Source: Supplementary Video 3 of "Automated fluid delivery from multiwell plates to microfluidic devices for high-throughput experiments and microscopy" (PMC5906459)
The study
The authors build a low-cost robot that moves one inlet tube between wells of a multiwell plate, so that many liquids can be delivered in turn to a microfluidic device on a microscope. They test it with dye, with living C. elegans, and with cultured cells.

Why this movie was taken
It monitors an automated cell staining protocol. Human mesenchymal stem cells were seeded the day before in a bonded PDMS-on-glass device with a serpentine channel. Programmed solutions: PBS washes between several steps, 4% paraformaldehyde (10 min), 0.25% Triton X-100 (10 min), 1% BSA (30 min), Alexa Fluor 488 phalloidin, which labels filamentous actin (30 min), and Hoechst, which labels nuclei (3 min). Single wide-field view, shown in grey, green fluorescence under 470 nm excitation; Hoechst is not the dye this channel targets. One frame per minute, 90 frames; the printed clock runs 00:00 to 01:29, read as hours:minutes. Channel width 200 µm.

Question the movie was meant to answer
How, if at all, do the fluorescence and appearance of the cells change during the protocol, when, and where in the channel?

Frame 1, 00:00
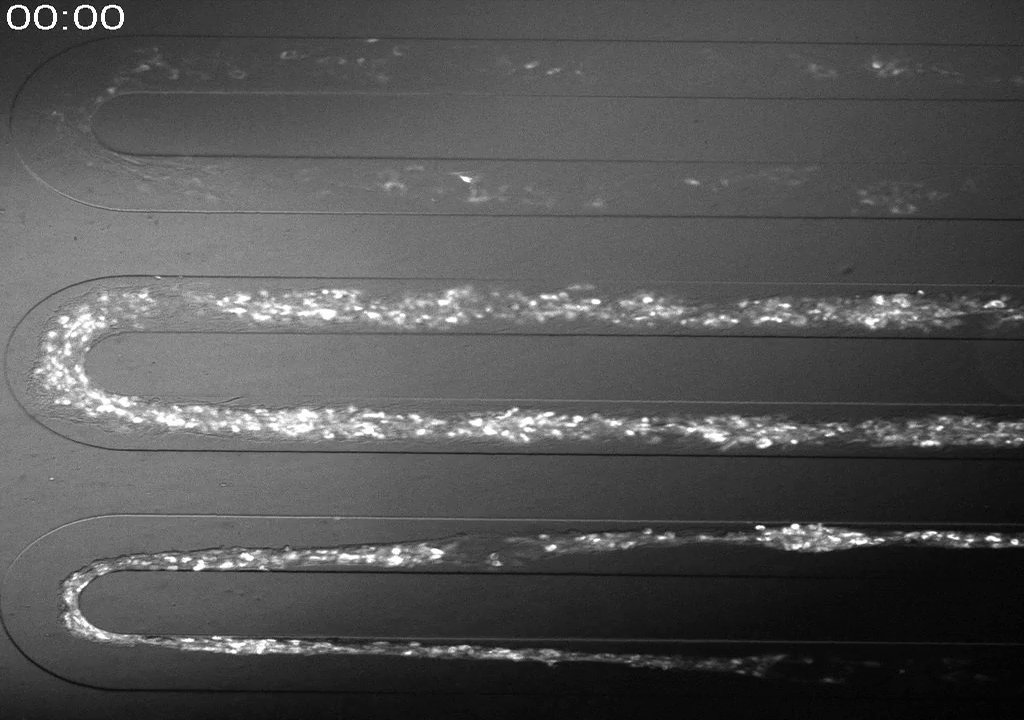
Human mesenchymal stem cells, adherent, contractile stromal cells, have had a day to settle in this serpentine channel. They normally spread through integrin adhesions and pull on the substrate and each other with actomyosin stress fibres. The protocol will turn them into a fixed preparation: paraformaldehyde crosslinks their proteins, Triton opens their membranes, BSA blocks non-specific binding, and phalloidin then binds filamentous actin. Phalloidin barely crosses an intact membrane, so actin labelling should depend on permeabilisation.

The fluorescent cells are unevenly distributed. They form a dense band along the middle loop and a narrow cord in the lower loop that hugs the inside of the bend, while the upper loop shows only scattered, dim patches. The upper loop may hold few cells, or cells that carry little signal: faint elongated outlines beside its inner bend suggest that some spread cells there are nearly dark. Many bodies within the band look compact or rounded, others elongated along the channel. The cord probably reflects cells adhering to one another and contracting away from the walls, although uneven seeding or flow could also produce it.

Cells are already bright at 00:00. If the clock starts with the protocol, this cannot be phalloidin; a pre-existing label, such as a cytoplasmic reporter or dye, or autofluorescence is possible, but the background names none. Later actin staining must therefore be judged against this starting signal, and one frame cannot show whether the cells are alive.

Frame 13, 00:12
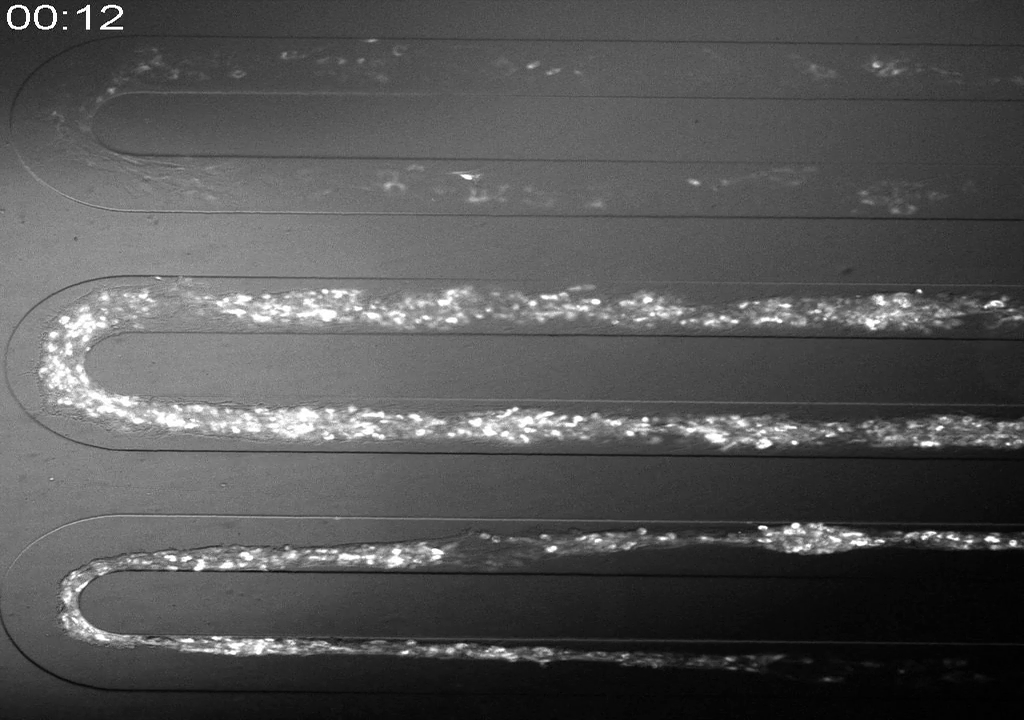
The cells are still a moving, tension-bearing tissue for the first six minutes, and then they lock in place. From 00:00 to about 00:06 the tail of the lower cord is drawn steadily toward the bend: bodies near its free end travel about 35 µm at 5 to 7 µm per minute, those halfway along about 10 µm, and those by the bend hardly at all. The spread tip moves less and separate cells beyond it stay put, so the tissue between is stretched. This graded movement looks like live cells contracting along the cord, although drag from the flow could add to it. The outer margin of the middle bend also draws inward by roughly 10 to 15 µm, a thin strand beside the middle loop's inner wall disappears, and at 00:04 two rounded bodies vanish from the sparse stretch of the cord as a matching pair appears at its opposite edge about 100 µm away, probably the same loosely held cells swinging across.

Movement ends between 00:06 and 00:08, and over the same minutes the crowded cells begin to brighten, gaining about 17% by 00:12 while the PDMS beside them does not. Arrival of paraformaldehyde would explain both: in other cells it abolishes small cellular motions (PMC6716545), and it can alter the fluorescence of cell contents. A change of medium with flow stopped is the main alternative. The starting label has not leaked, and nothing suggests phalloidin.

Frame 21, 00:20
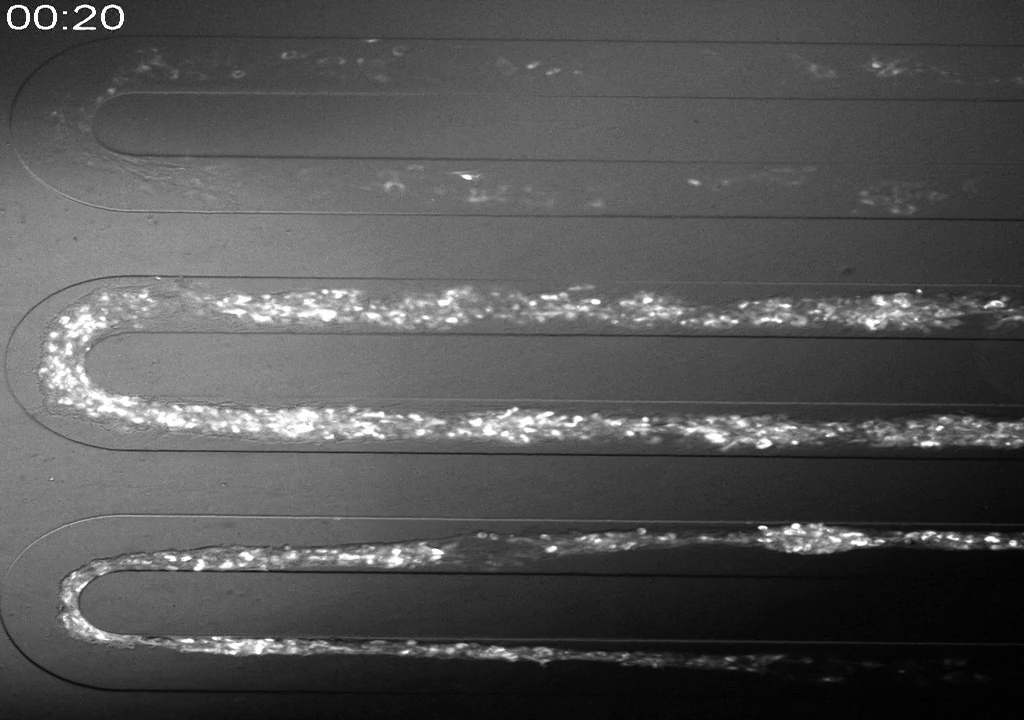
The cells stay locked in place through these eight minutes, as a crosslinked cytoskeleton and adhesions would keep them. The same bodies can be matched one by one around the middle bend, along the lower cord and in its dense knot, and the tail that was retracting earlier no longer moves. Only the pair of rounded bodies at the edge of the cord's sparse stretch still sways by a few micrometres, so these are loosely attached.

The starting label turns from gain to loss. The crowded cells brighten a little further until about 00:17, then dim by roughly 7 to 11% between 00:17 and 00:20 in the middle band and lower cord, while the dim upper-loop cells barely change. The rise had lasted about eleven minutes, close to the ten-minute fixative step, so its reversal may mark fixative being washed out. Some label could also be leaking already: paraformaldehyde itself makes membranes leakier (PMC6716545), and in HeLa cells 4% formaldehyde left some cytosolic protein mobile for over an hour (PMC6288139). Gradual bleaching does not explain a signal that first rises. No cell develops fibre-like staining, so nothing yet indicates phalloidin on actin.

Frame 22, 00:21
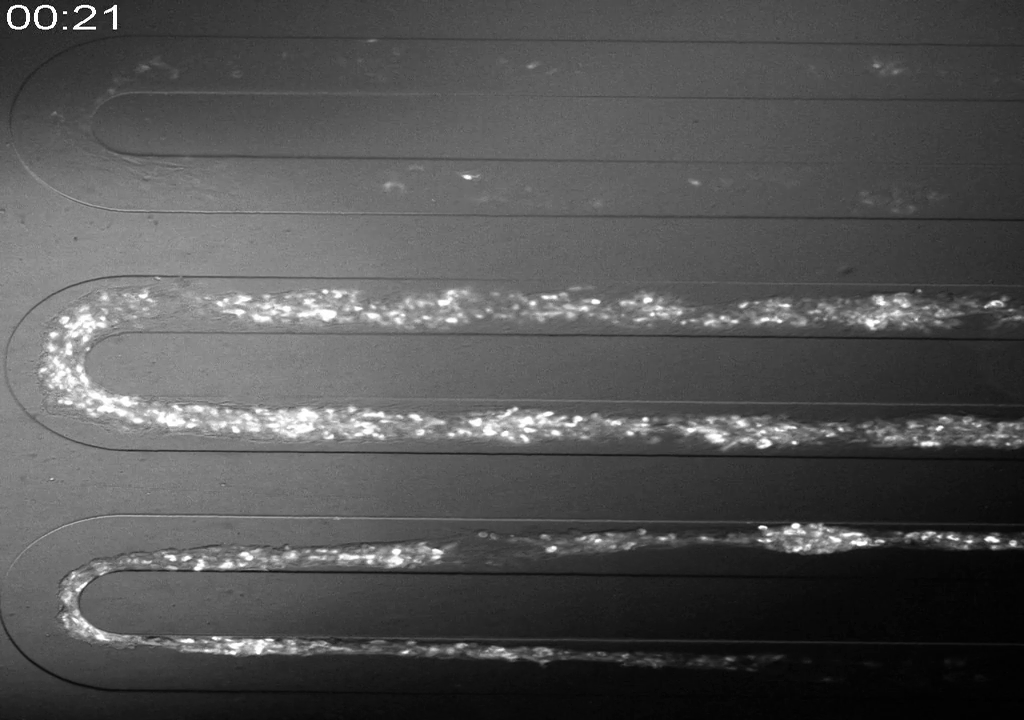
The sparsest cells have abruptly lost much of their starting label, most likely because Triton has begun opening their membranes. Between 00:20 and 00:21, many scattered cells in the upper loop fade almost to background while neighbours dim less, and the thin far end of the lower cord loses about a quarter of its signal. The survivors, including a few bright upper-loop bodies, have not moved, and faint cell outlines persist at the upper bend. This favours label leaking from anchored cells over wholesale detachment, although individual cells could have washed away. Bleaching should not act so suddenly or selectively.

The dense middle band and the knot in the lower cord also dim, but only by about 5 to 10%, so they still look bright. Crowded cells probably receive detergent and release label more slowly, and thicker layers hold more label to lose. A detergent front moving along the channel is possible, but fading in both the upper loop and the lower tail suggests local cell density matters. The loss also argues against phalloidin binding at this stage.

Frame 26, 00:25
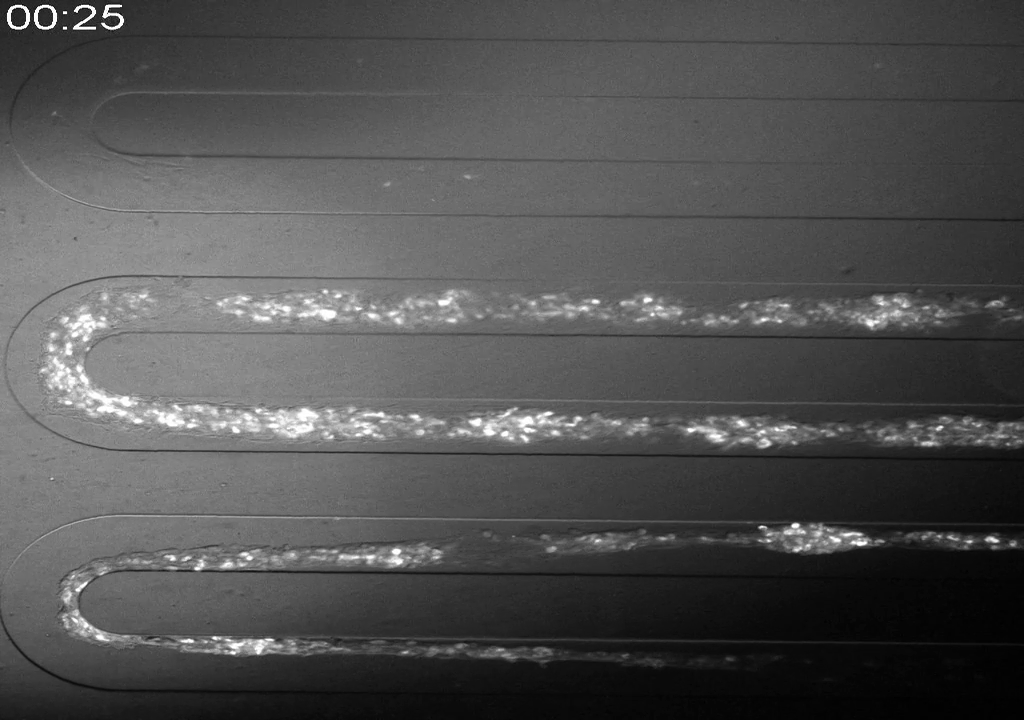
The permeabilised cells keep losing their starting label, and the loss now reaches the crowded ones too. In the upper loop, most of the signal is gone by 00:23, and the last few bright bodies shrink to barely visible specks by 00:25; the thin tail of the lower cord dims further. The dense tissue fades more gently: since 00:20 the upper arm of the middle band has lost about 30%, and the lower arm, the lower cord and its knot about 20 to 25%. The crowded stretch of the lower arm next to the bend changes least, though its brightest bodies are clipped by the camera, which hides part of their loss.

This graded decline fits Triton extracting membrane lipid and letting soluble label diffuse out, fastest where cells are exposed and slowest where neighbours hinder escape. In other fixed cells, mass loss in Triton took about two minutes at 1% and over eight at 0.5% (PMC6716545), so a decline lasting many minutes at 0.25% is reasonable. Label crosslinked by fixative would remain, which may explain part of the persisting signal. Bleaching may contribute, but alone would not fade exposed cells first.

The surviving cells hold their positions, as crosslinked cells should. No cell brightens, so phalloidin binding is still not evident.

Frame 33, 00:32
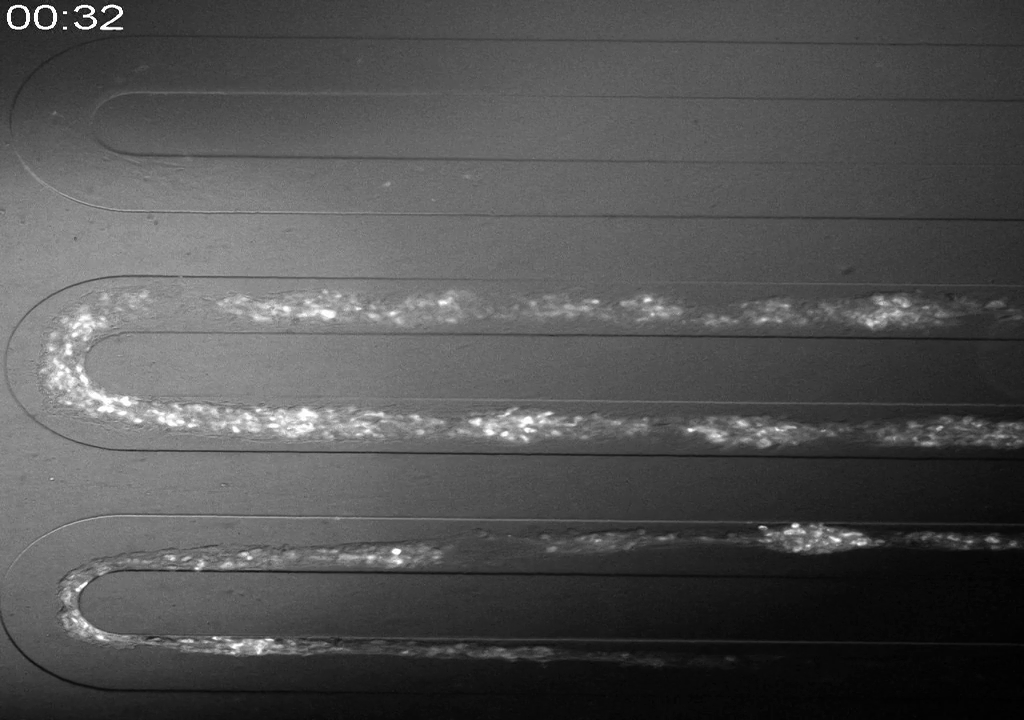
The permeabilised cells go on losing their starting label, slowly until 00:30 and then with a second, faster drop. Between 00:25 and 00:30 the crowded cells fade by only a few percent per minute. At 00:31 the lower cord dims along its whole length, and one minute later the middle band follows, each losing well over a tenth of its remaining signal in a minute. By 00:32 the upper arm of the middle loop has become a dim, cloudy band, and the lower cord has lost just as large a fraction, about 35 to 40% since 00:25, its knot about a fifth. The crowded lower arm next to the bend still holds most. The sparse upper loop has little left to lose.

The slow phase fits label diffusing out through opened membranes and past crowded neighbours. The faster drop comes about ten minutes after the first loss, when Triton should give way to PBS, so flowing wash may be clearing label that had been released or loosened. Its earlier start in the lower cord suggests fresh fluid reaches that loop first. Bleaching would not accelerate in this way.

Cell clusters keep their positions and outlines, so the dimming is not mainly detachment. No cell gains signal, leaving phalloidin binding unseen.

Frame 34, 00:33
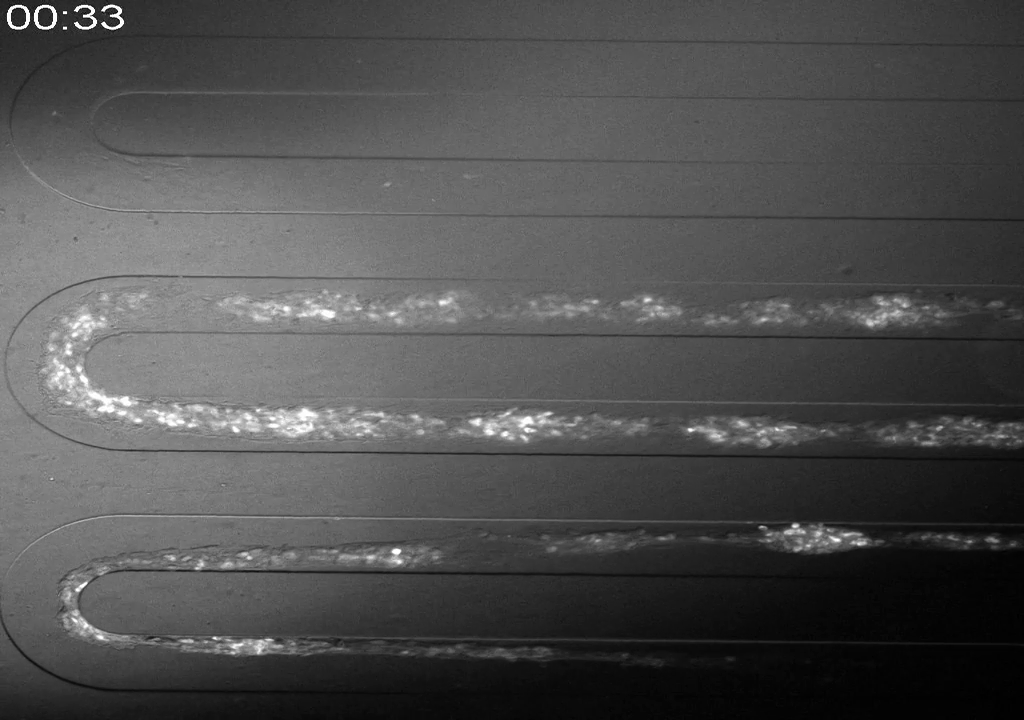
The fixed, permeabilised cells are still losing label over this minute, in the tail of the faster drop that began at 00:31. The middle band loses about 6 to 9% and the lower cord about 9 to 15% relative to the PDMS beside them, on top of a slight dimming of the whole field. Their fluorescent bodies therefore look softer because they hold less signal, with only a minor contribution, if any, from focus. The sparse upper-loop cells have almost nothing left to lose.

The same bright bodies can be matched in both arms of the middle loop, along the lower cord and in its knot, and the sparse gap in the cord keeps its shape, so the crosslinked cells remain anchored. If Triton arrived near 00:21, its ten minutes are over and the cells are probably in wash, which would carry away released label; the label still left is crosslinked in place or held deep in crowded layers. BSA, due next, is unlabelled and only occupies sticky sites, so little visible change would be expected from it. No cell brightens or shows fibres, so phalloidin binding remains unseen.

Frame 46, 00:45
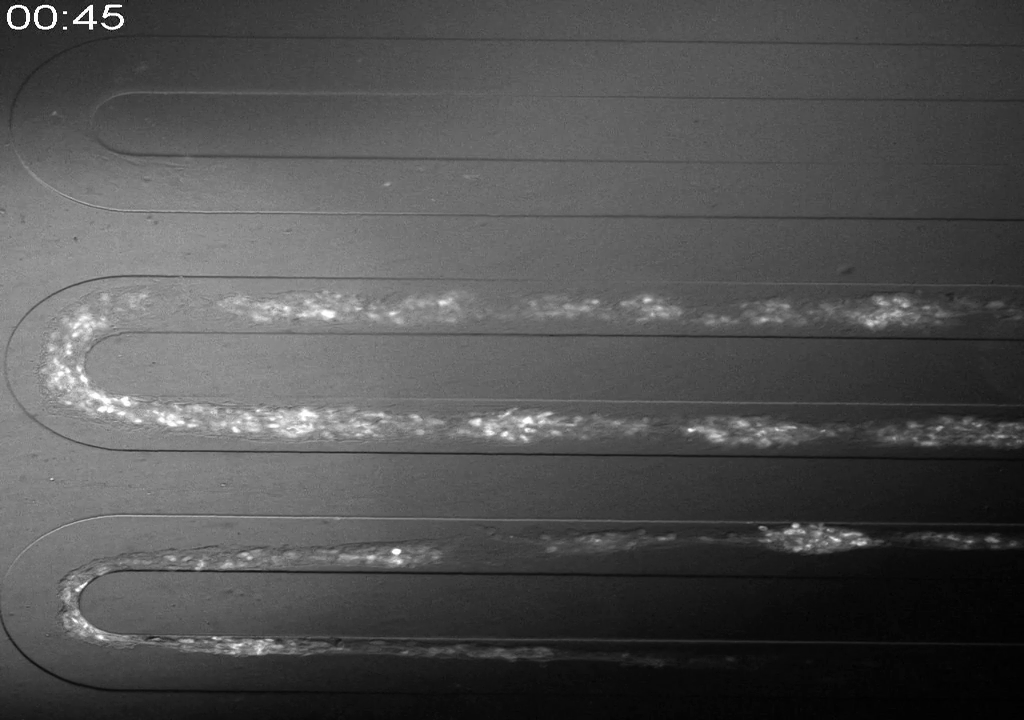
The fixed, permeabilised cells have reached a plateau. Over these twelve minutes the same bright bodies persist in both arms of the middle loop, along the lower cord and in its knot, with no clear gain or loss of signal beyond slight softening and frame-to-frame variation. The cells also keep their outlines and the cord keeps its gap, so they remain anchored.

The plateau suggests that the freely diffusing label has mostly gone and that the rest is crosslinked or otherwise retained. It also weakens bleaching as a main cause of the earlier fading: if illumination stayed the same, bleaching should have continued here, unless the remaining label is more photostable.

By timing, the cells are probably in BSA, whose unlabelled protein coats sticky sites without changing this signal. Neither the cells nor the fluid around them brightens, so there is no sign of phalloidin yet. This steady residual signal is the baseline for judging later actin staining.

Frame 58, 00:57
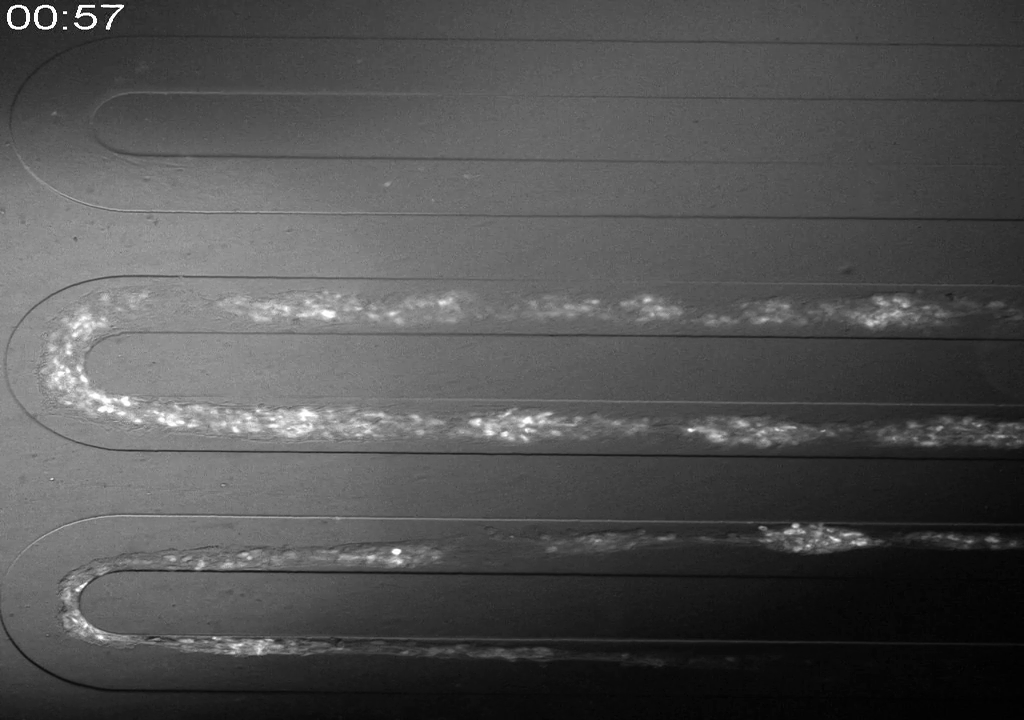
The fixed, permeabilised cells stay on their plateau for another twelve minutes. The same bright bodies persist around the middle bend, in both arms, along the lower cord and in its knot, and no cell cluster brightens, fades or shifts beyond frame-to-frame variation. The emptied upper loop stays dark. The remaining label is therefore firmly held, probably crosslinked to cell protein, and the cells remain anchored.

This fits the long BSA block, in which unlabelled protein would occupy sticky sites without changing this signal. If Triton arrived near 00:21, its ten minutes plus thirty of BSA would end near 01:01, and each wash in between pushes phalloidin later still. Neither the fluid nor the cells, including the sparse ones that lost their label and should reveal new actin staining most easily, show it yet.

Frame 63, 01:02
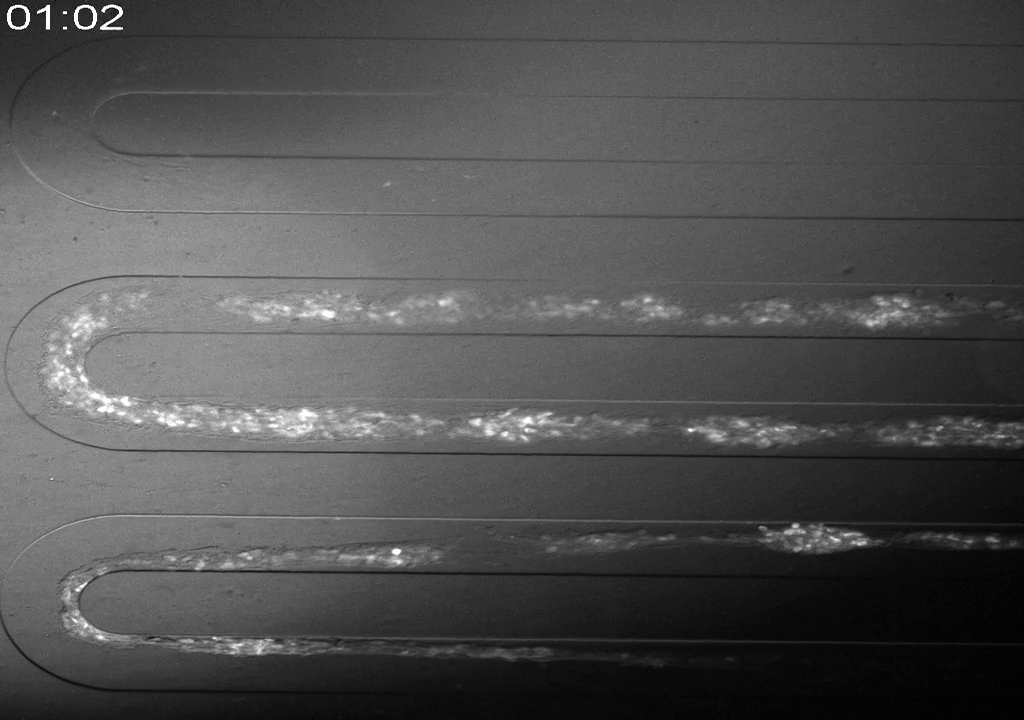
The fixed, permeabilised cells remain on their plateau. From 00:57 to 01:02, the same bright bodies persist around the middle bend, in both of its arms, along the lower cord and in its knot, with no gain or loss beyond frame-to-frame variation. The retained label is still firmly held and the cells are still anchored.

By the earlier estimate, BSA should be ending and phalloidin arriving about now, but the cells give no sign of actin labelling. The sparse, label-depleted cells of the upper loop stay dark, the outlined margins of the middle band gain no fibres, and the channel fluid is no brighter than the PDMS beside it. The cells are probably still in BSA or the following wash. Dilute phalloidin might add little glow to the fluid, so its first reliable sign would be gradual brightening of the cells as it accumulates on filaments.

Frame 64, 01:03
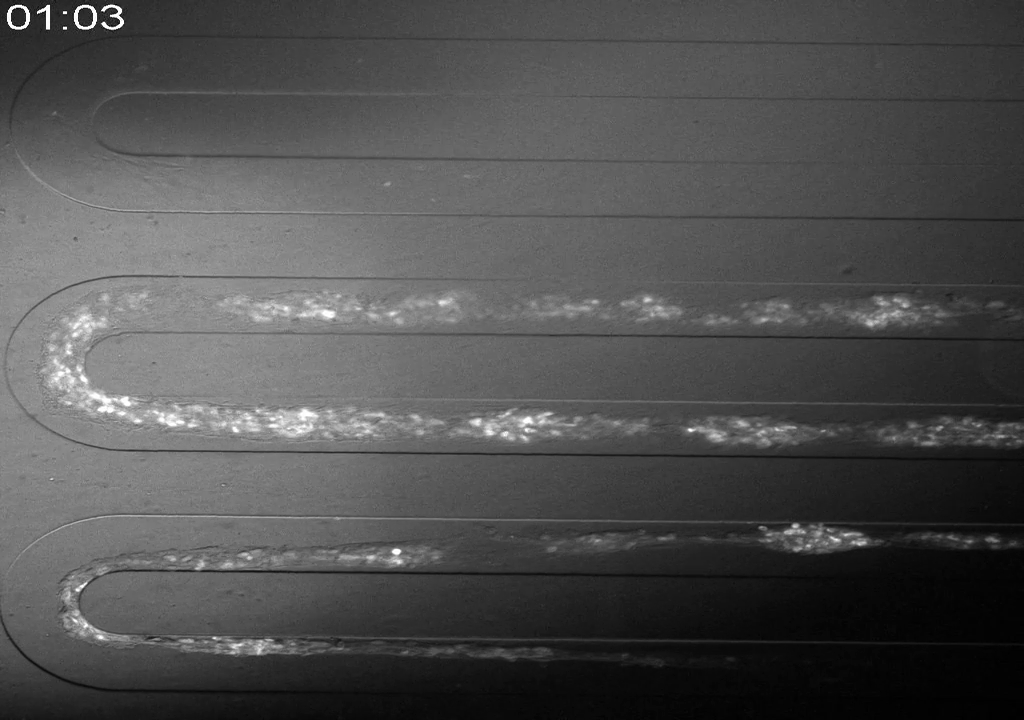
The fixed, permeabilised cells do not change over this minute. The thin streaks beside the upper loop's inner bend, the weakly fluorescent cell margins of the middle loop's upper arm and the bright bodies of both arms, the lower cord and its knot all keep the same signal relative to the PDMS beside them. The whole field, PDMS included, becomes about 1% dimmer, which is a change in illumination or in the optics and not in the cells.

The retained label is therefore unchanged and the cells stay anchored. By timing, BSA should be ending about now, and unlabelled protein or buffer passing over the cells would leave no mark in this channel. The label-depleted cells of the upper loop remain the place where new actin staining should show first, and they give no sign of it. When phalloidin does arrive, it should accumulate on filaments and make these cells brighten while the PDMS does not.

